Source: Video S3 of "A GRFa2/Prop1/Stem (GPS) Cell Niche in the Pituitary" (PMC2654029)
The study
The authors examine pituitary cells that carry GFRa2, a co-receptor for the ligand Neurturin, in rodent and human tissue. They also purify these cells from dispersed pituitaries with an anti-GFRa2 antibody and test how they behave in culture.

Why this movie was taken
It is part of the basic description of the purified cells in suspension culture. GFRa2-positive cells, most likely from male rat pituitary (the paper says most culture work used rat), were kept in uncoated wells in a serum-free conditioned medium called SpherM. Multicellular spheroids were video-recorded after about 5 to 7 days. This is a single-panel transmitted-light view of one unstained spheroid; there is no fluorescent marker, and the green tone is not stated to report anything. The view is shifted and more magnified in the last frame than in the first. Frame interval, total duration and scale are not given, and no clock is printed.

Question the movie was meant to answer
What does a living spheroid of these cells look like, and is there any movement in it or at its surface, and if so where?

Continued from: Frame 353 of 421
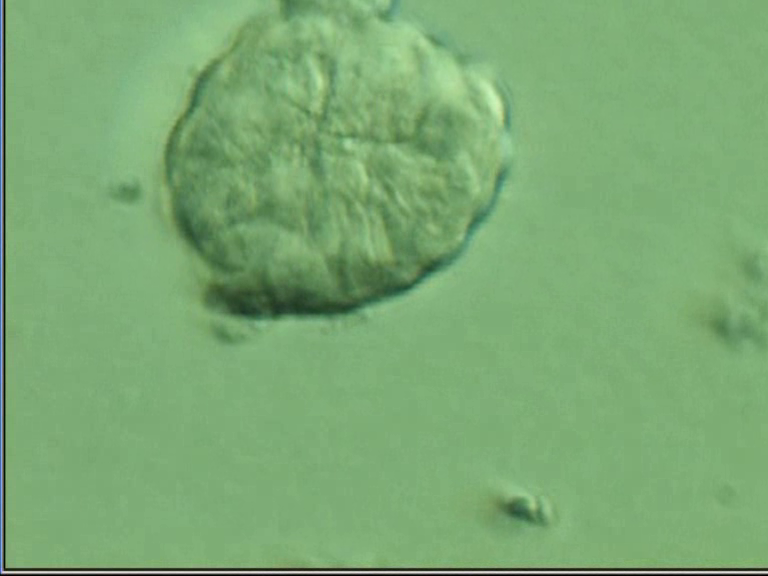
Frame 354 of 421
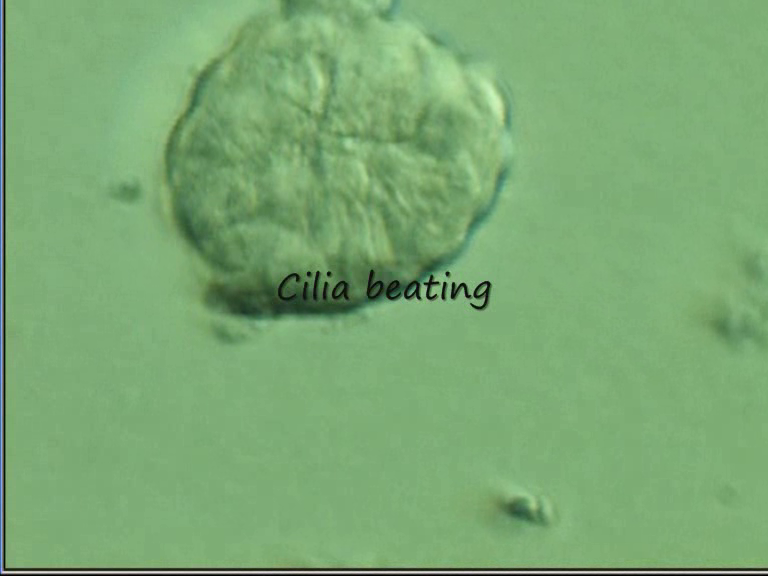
The spheroid's cells do not change in this single step: the seams, bright point, elongated streaks and smooth margin all keep their places. Only the authors' caption has returned, again after about a dozen frames, so it says nothing about when beating starts or stops.

The faint bristles look the same in both frames because the recording repeats one image here; only about two in every five frames bring a new one. Their match is therefore no evidence against beating. It does explain why a stroke is hard to see. If playback were real time at ordinary video rate, new images would arrive only about 10–12 times per second, whereas cilia of rat brain ependyma, for example, beat about 28–36 times per second at 30–37 °C (PMC3555703). Cilia beating at such rates would pass through more than one whole stroke between images and appear to jump in no clear order, which is how this fringe behaves.

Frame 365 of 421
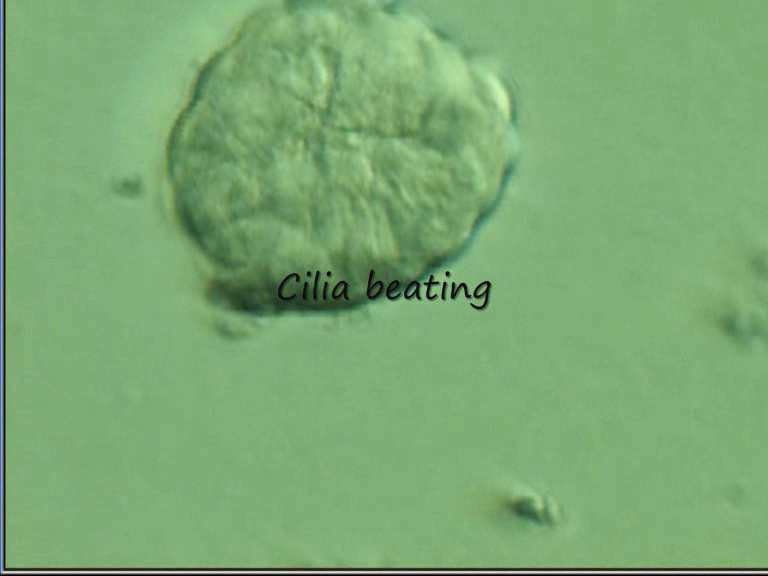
The spheroid's cells keep their arrangement over this interval, with the seams, elongated streaks and bright point in register and no cell blebbing, dividing or changing neighbours. The small displacement is shared with nearby specks, so the spheroid is still neither swimming nor turning.

The bristles travel with the outer cells as the view shifts, while the caption stays fixed. That makes them unlikely to be a compression trace of the lettering and supports a structure attached to the cell surface. Individual bristles look darker or fainter from moment to moment in no consistent order, and together they change about one and a half times as much as the fixed fragment and twice as much as the open medium, while the margin beneath stays still. Anchored motile cilia sampled too coarsely to show their stroke would look like this. Passive protrusions fluttering in the medium are harder to exclude, so attachment and movement are both supported, but active beating is identified mainly by the authors.

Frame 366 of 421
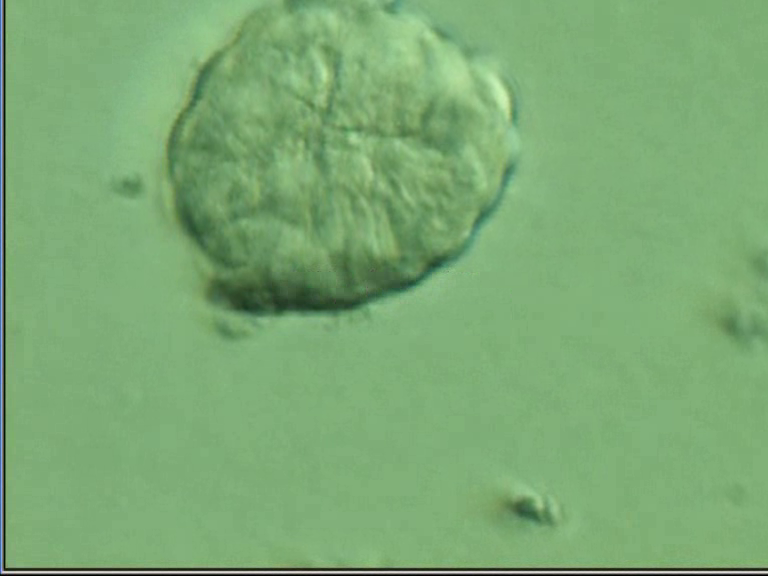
The spheroid's cells do not change in this single step, which repeats the same image: the seams, bright point, elongated streaks and hanging fragment all keep their places. Only the flashing caption has gone, which says nothing about when cilia beat.

The bristles remain outside the same few outer cells, while the margin that the lettering had covered is again smooth. The restricted patch therefore does not depend on the caption hiding a longer fringe, although protrusions pointing toward or away from the viewer could still be missed. If these are motile cilia, only some of the surface cells seen in profile appear to carry them, perhaps because the purified cells differ in how specialised they are or in which way they face.

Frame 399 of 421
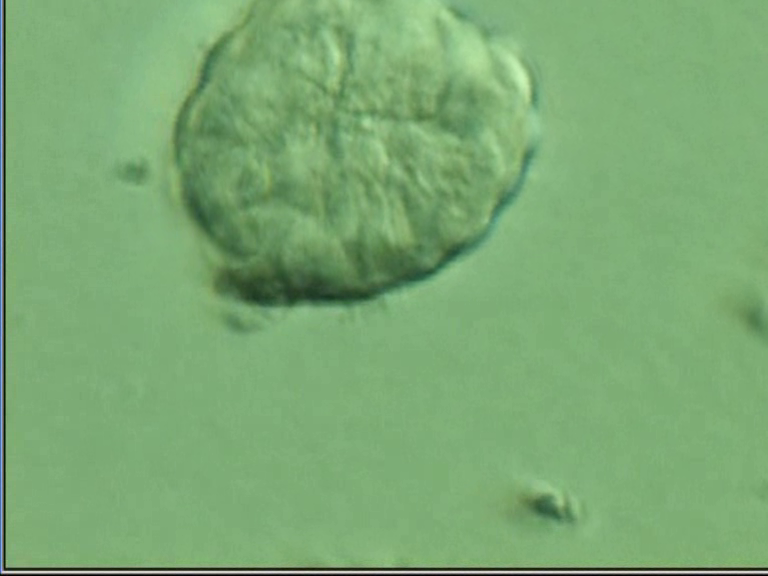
The spheroid's cells still hold their arrangement: the seams meet at the same centre, the bright point stays beside the same seam, and no cell blebs, divides or changes neighbours. The displacement and slight enlargement are shared with nearby specks, so the spheroid is not swimming. The caption no longer flashes, which ends the authors' labelling rather than any cell activity.

The bristles persist on the same few outer cells and keep changing shape: compact and slightly hooked at one moment, several short spikes at another, while the margin beneath stays smooth. No lettering covers this region now, yet the fringe still varies more than the open medium and the fixed fragment, so the movement does not come from the caption. It favours flexible, anchored projections such as motile cilia over rigid debris. The shapes follow no clear order, so a stroke or beat rate cannot be read, and a single change of shape should not be taken as a trend.

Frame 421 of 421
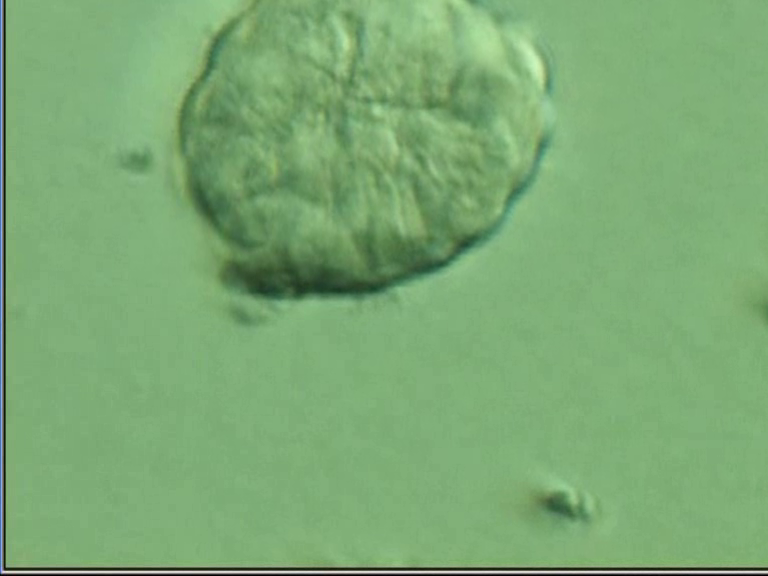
The spheroid ends the movie with its cells still in place: the seams meet at the same centre, the elongated streaks and bright point keep their positions, and the smooth margin neither blebs nor ripples. Its slight shift and enlargement still match those of the nearest specks, so it is not swimming or growing.

The bristles stay on the same few outer cells, while their separate spikes fade into a softer tuft and partly reappear in no clear order. The change is again greater than in the open medium or the fixed fragment.

Overall, the movie shows a stable, probably adhesion-held cluster whose one clear site of activity is this short stretch of surface, present and shifting from the first frames onward. The authors identify it as beating cilia, which would fit a few outer cells retaining or rebuilding a ciliated, cleft-like surface. The frames support an attached, moving fringe, but neither a stroke nor any resulting flow; high-speed imaging or staining for acetylated tubulin could test the reading.

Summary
GFRa2-positive pituitary cells hold together in this spheroid, probably through cell–cell adhesion, since the uncoated well offers little to grip. Seams, probably cell borders, converge on a common centre, as expected of wedge-shaped epithelial cells in a rosette, although polarity is not marked and no open lumen is evident. From frame 1 to frame 421 the same seams persist, and no cell visibly divides, blebs or changes neighbours. A rounded knob stays attached by its neck until the view shifts past it, late in the movie. Spheroid and nearby specks enlarge and shift together by about half through a zoom, so I see no growth, swimming or rotation; one loose cluster drifts slightly toward the spheroid. A short, hair-like fringe sits on a few outer cells opposite the knob from frame 1 through frame 421. Its hairs keep changing, more than the open medium or a fixed fragment nearby, while the cell edge stays still. The authors label this region "Cilia beating" (flashing on from frames 304, 329 and 354). In other epithelia, dynein-driven cilia beat while the cell bodies stay still, which fits this quiet margin.

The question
The movie largely answers it. A living spheroid is a compact, smooth-edged cluster with rosette-like seams and, here, an attached knob (frames 1 and 240). The cell bodies and most of the margin stay still. Movement is confined to the short fringe on the outer surface opposite the knob, about one-fifth of the spheroid's width, where one hair is straight near frame 208 and bent or fainter a few images later. The fringe varies about one and a half to three times as much as the open medium, and most clearly exceeds steady structures in frames 1–99 and 205–299. Only two in every five frames bring a new image, so neither stroke nor rate can be read, and no flow is visible. Local movement is therefore shown; that it is ciliary beating rests on the authors' caption, which fits the place and form of the fringe.

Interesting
1. The seams keep one shared centre throughout, and narrow streaks run from near it toward the fringed margin. The cells may have rebuilt epithelial polarity around a closed, cleft-like centre. I am moderately confident of the rosette and unsure of polarity, because packing could mimic it. Staining for ZO-1, E-cadherin and apical aPKC in optical sections would test this.

2. The moving fringe occupies only a short outward-facing stretch. Some cells may be more specialised, or face the medium while others face inward; the rat cleft lining also mixes multiciliated cells with cells bearing only microvilli (PMC10218750). Confidence that the hairs are motile cilia is moderate; passively fluttering protrusions remain possible. High-speed imaging with tracer beads, plus acetylated tubulin, FOXJ1 and GFRa2 staining, could separate these possibilities.

3. This spheroid stays put, whereas a hollow spheroid in another recording of the same study travels across the dish. The number, coordination or outward facing of cilia may decide which spheroids swim, or this one may be lightly stuck; confidence is low. Counting ciliated surface cells in swimming and still spheroids would test it.

